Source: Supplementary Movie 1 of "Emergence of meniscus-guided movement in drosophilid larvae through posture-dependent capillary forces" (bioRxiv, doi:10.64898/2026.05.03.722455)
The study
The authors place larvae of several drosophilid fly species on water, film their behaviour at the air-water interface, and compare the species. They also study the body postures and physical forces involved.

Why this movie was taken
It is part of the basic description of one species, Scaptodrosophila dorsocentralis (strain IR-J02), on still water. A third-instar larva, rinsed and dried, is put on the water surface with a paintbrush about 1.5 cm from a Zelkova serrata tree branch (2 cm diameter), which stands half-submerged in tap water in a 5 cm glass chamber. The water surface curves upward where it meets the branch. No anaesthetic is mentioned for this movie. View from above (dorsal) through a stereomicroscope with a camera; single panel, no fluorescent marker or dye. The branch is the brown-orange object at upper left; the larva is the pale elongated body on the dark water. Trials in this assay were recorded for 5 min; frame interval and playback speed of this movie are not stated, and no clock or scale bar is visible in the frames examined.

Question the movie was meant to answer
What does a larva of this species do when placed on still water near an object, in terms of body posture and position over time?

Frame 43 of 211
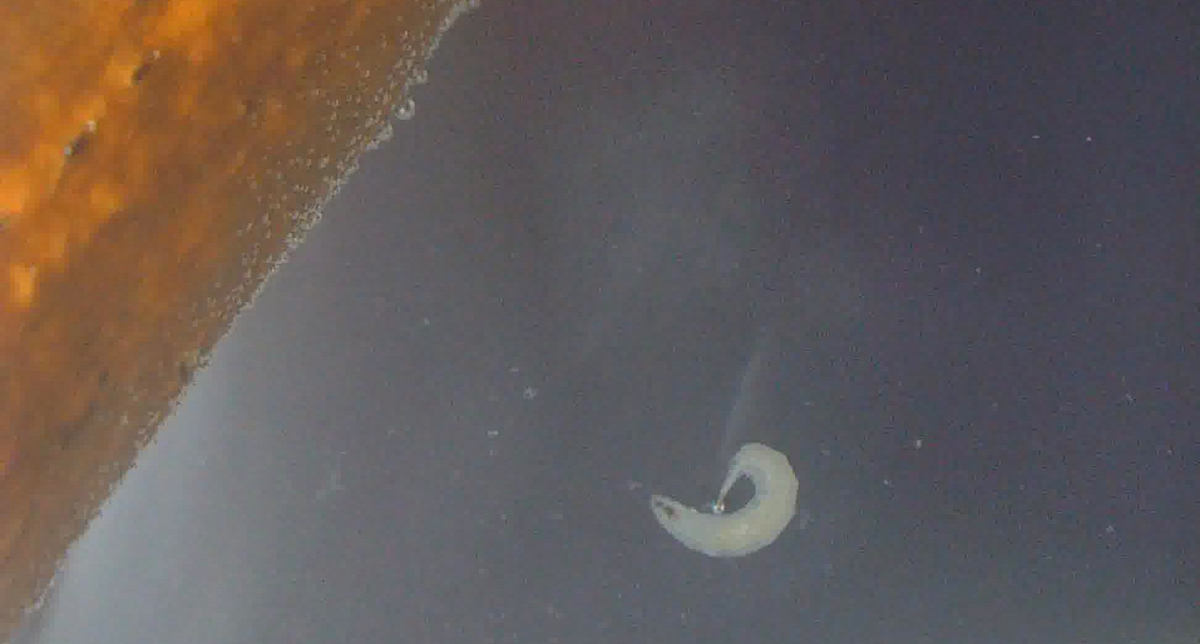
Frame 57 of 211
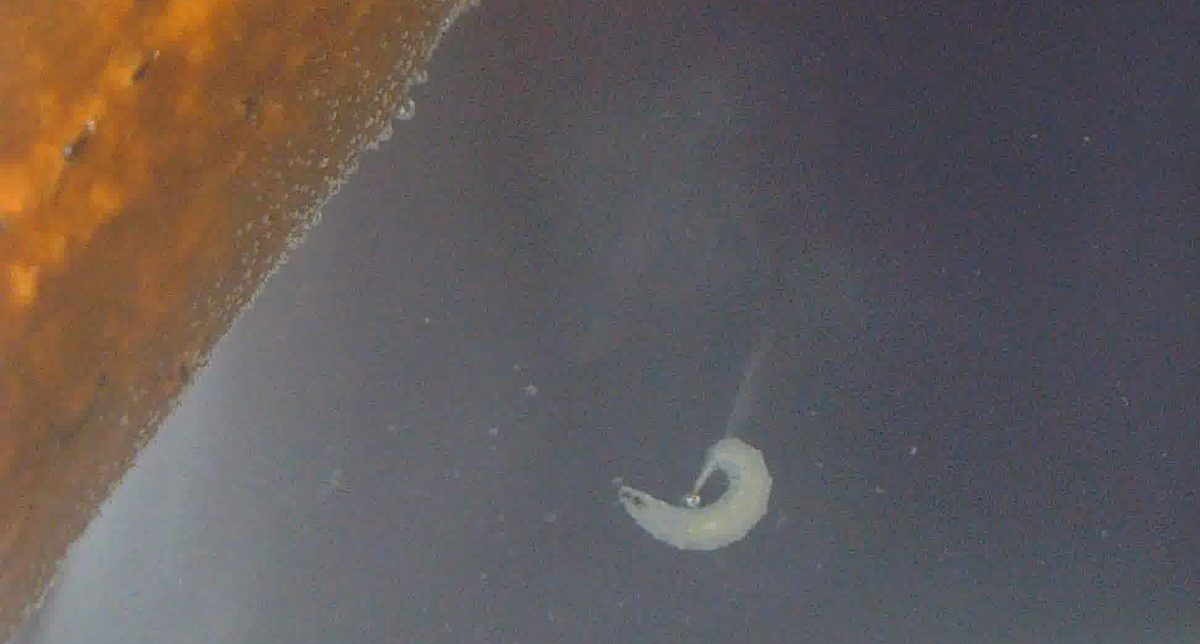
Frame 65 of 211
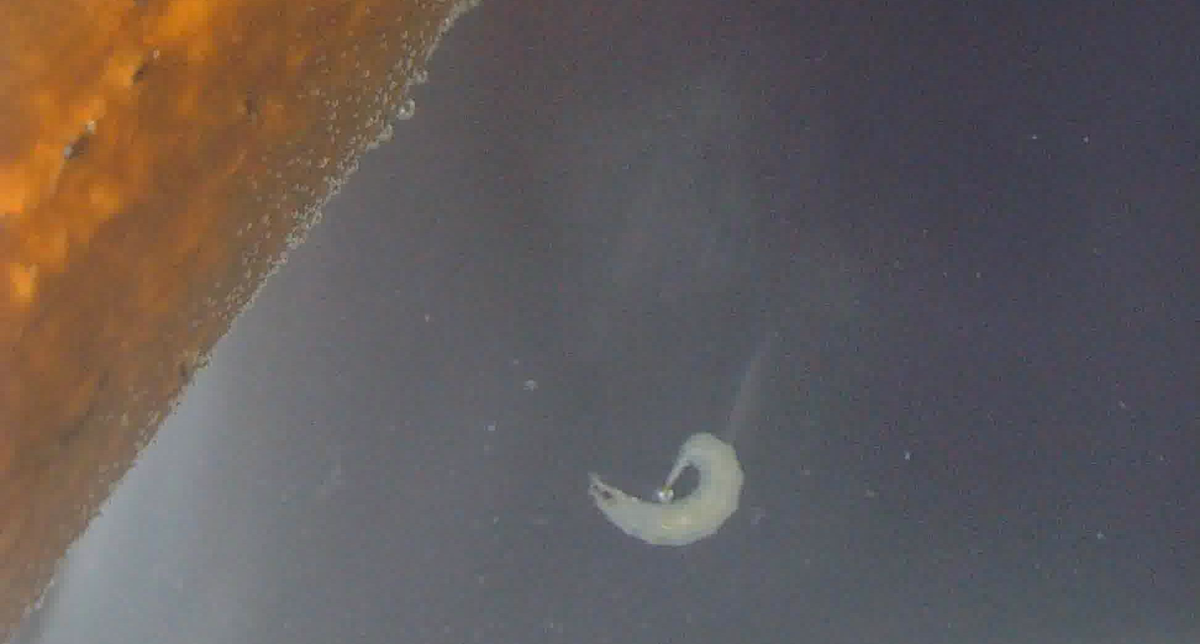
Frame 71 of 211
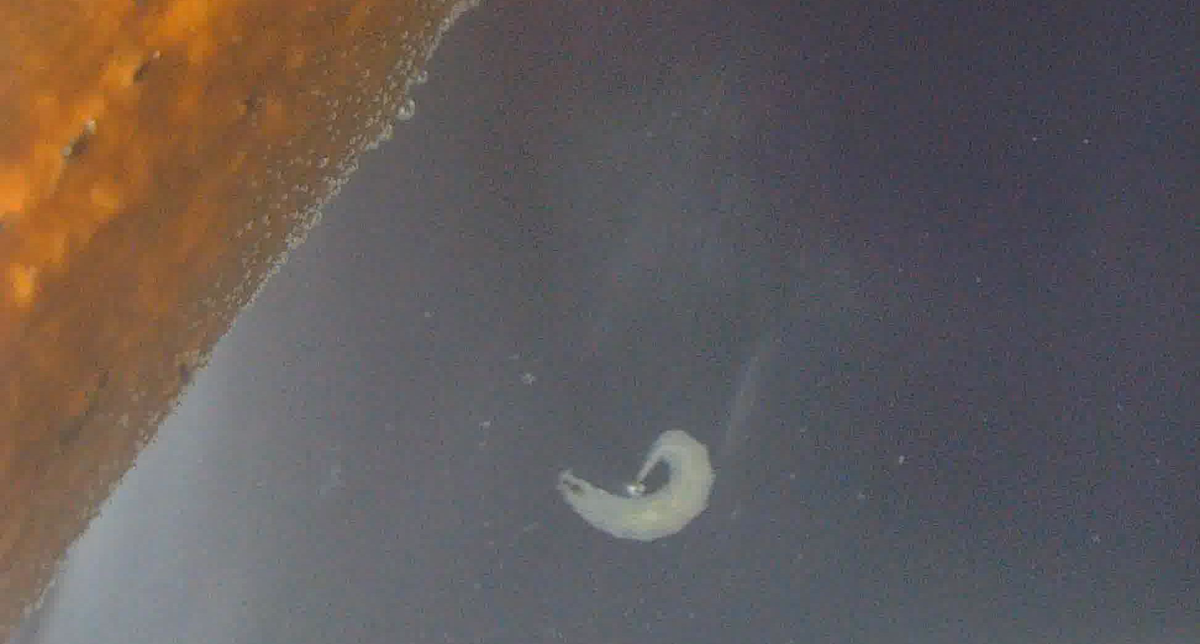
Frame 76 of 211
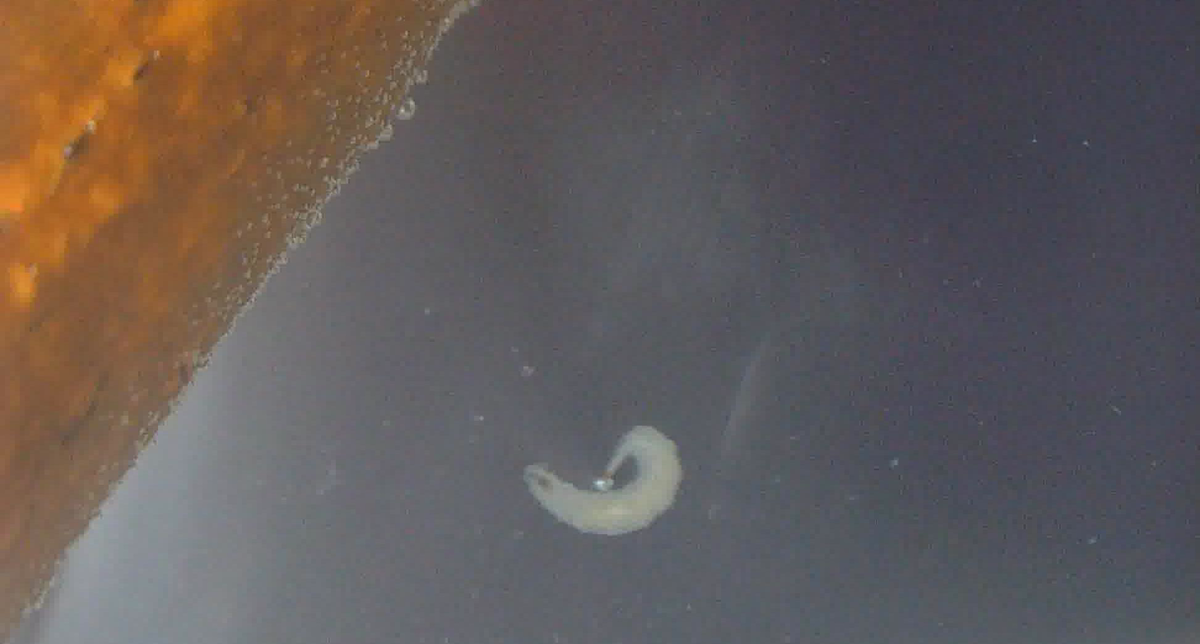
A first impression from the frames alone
The larva glides head first to the branch in a held C, without strokes and with rising speed. Seen: the larva keeps one curled shape, with the slender tail across the inner side, and travels about three curled widths to the bark. No bending cycle or body wave appears, and distant specks barely move. Known: a body that deforms the water surface can be pulled along a wall's meniscus, as other small water-surface animals are. Inference: a soft, legless, terrestrial-type fly larva uses muscle only to hold a posture and lets capillarity supply the transport. Water-walking insects and beetle larvae do comparable things, so the novelty would lie in this animal and in its use of head and tail as the surface contacts.

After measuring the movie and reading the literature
Curled fly larva glides to the branch
A fly larva on still water holds one curled posture and is drawn faster and faster, without visible strokes, up the curved water surface to a branch, which is the main result the source paper itself reports and explains.

The direct tests of cause cannot be made on these files: no wall with a downward meniscus, no dead larva fixed in the posture, no surface-height map. What follows is one larva, checked against five other movies.

A Scaptodrosophila dorsocentralis larva put on still water curls, lays its thin tail across the inner side of the curl, and travels head first to a half-submerged branch. Approach speed climbs from about 1 px/frame at frame 44 to 22 at frame 96, nearly exponentially in time. Outline measures vary by about 1% or less around a slow trend. The camera is still and no frames repeat. The travel is about 2.5 curled lengths, not three, and the curl opens slightly.

The first reader missed that the curled larva first drifts away from the bark and turns back near frame 35. One constant attraction growing exponentially toward the wall fits this turn and the run to 0.67 px, so no stroke is needed. The best decay length is shorter than the paper's capillary length, which fits worse (2.06 px); I do not know why.

Wallward transport appears in 3 of 3 other S. dorsocentralis movies opened. A held posture is visible in two: sliding up a meniscus from the side and in a dish. The third is less tidy: its overlay marker first moves away from the branch, turns abruptly and approaches unevenly before a fast finish, and the body is not resolved. A smooth glide is therefore not claimed for every trial. The one D. melanogaster larva bends continually and ends farther away. One pinned silicone shape with no motor travels to the wall, though it slows before speeding up.

Seen: steady posture and rising speed. Inferred: capillarity supplies the transport. The mimic and the authors' reported CO2 and flat-shape controls make that the best explanation, but CO2 also abolishes the posture.

It is not new. It is the paper's title result. Fig. 1b shows this very trial, Fig. 2 the posture sequence, Fig. 3 contact points, velocity fit and forces, Fig. 4 the mimic; the text says larvae start slowly and accelerate. The authors name water treaders and leaf beetles as precedents and claim the first case in Diptera. Two other papers opened describe active waving or flicking instead. What is left over is an outward drift in 2 of 2 branch trials, probably leftover momentum or flow. Score low: a correct reading of a result already reported.

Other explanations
1. Hidden swimming strokes. For: vertical motion is poorly seen from above; Movie 2's abrupt turn could be active. Against: residuals of about 1% or less in shape and 2.4% in speed; held posture in sampled lateral frames; PDMS moves. About 3%.
2. Water current or brush push. For: outward drift in 2 of 2 branch trials (main and Movie 2); surface flow not measured. Against: the main larva stops, reverses and accelerates 23-fold, whereas a push decays; D. melanogaster is not carried to the branch. About 2% for the approach; leftover momentum or flow may well explain the outward drift.
3. Marangoni propulsion by a secreted surfactant. For: not excluded for the larva. Against: speed rises with nearness to the wall; PDMS control and mimic differ in shape by the authors' design. About 1%.
4. Any floating larva is attracted regardless of posture. Against: 0 of 1 D. melanogaster seen; other species, CO2-treated larvae and flat PDMS reported to fail. About 1%.
5. Camera drift or repeated frames. Bark shift 0 px, no duplicates. Under 1%.

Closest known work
Nearest opened: the source preprint 10.64898/2026.05.03.722455. Same animal, movie and explanation. Left over: only the brief outward drift and the tail-tip highlight.

PMC8192529 (Dixa larvae), opened by passages: dipteran larva held at the surface by hydrophobic and hydrophilic parts, but it propels itself by waving its anterior body.

PMC8445081 (terrestrial caterpillars on water), opened by passages: some terrestrial larvae move forward, one reached shore, by undulating or flicking, not by a held posture.

Hu and Bush 2005 (meniscus climbing by water treaders and water-lily leaf beetles): not opened; known through the preprint. Same physics, other insect orders.

PMC8004620 (floating object and wall, Cheerios effect): only the search abstract seen; attraction or repulsion depends on wall wettability, artificial objects.

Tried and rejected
- Stroke cycle in shape or speed: none found in the main movie; the same kind of tracking finds bending in Movie 3 (solidity 0.70-0.94, major-axis CV 22%).
- Camera drift and duplicates: none; Movie 2 branch shift 0 px through frame 201.
- Pull switching on with the tail-tip highlight: not needed.
- Decay length scan: best of those tried 101 px (0.67 px rms); 80, 120, 135, 151 and 170 px give 1.9, 1.07, 1.58, 2.06 and 2.51. An earlier fixed value of 190 px used a wrong scale.
- A smooth monotonic approach as a general rule: rejected by Movie 2.
- First script ran out of memory; main tracking fails after about frame 98 over bark. Movie 4 speed not measured because the camera follows the larva.

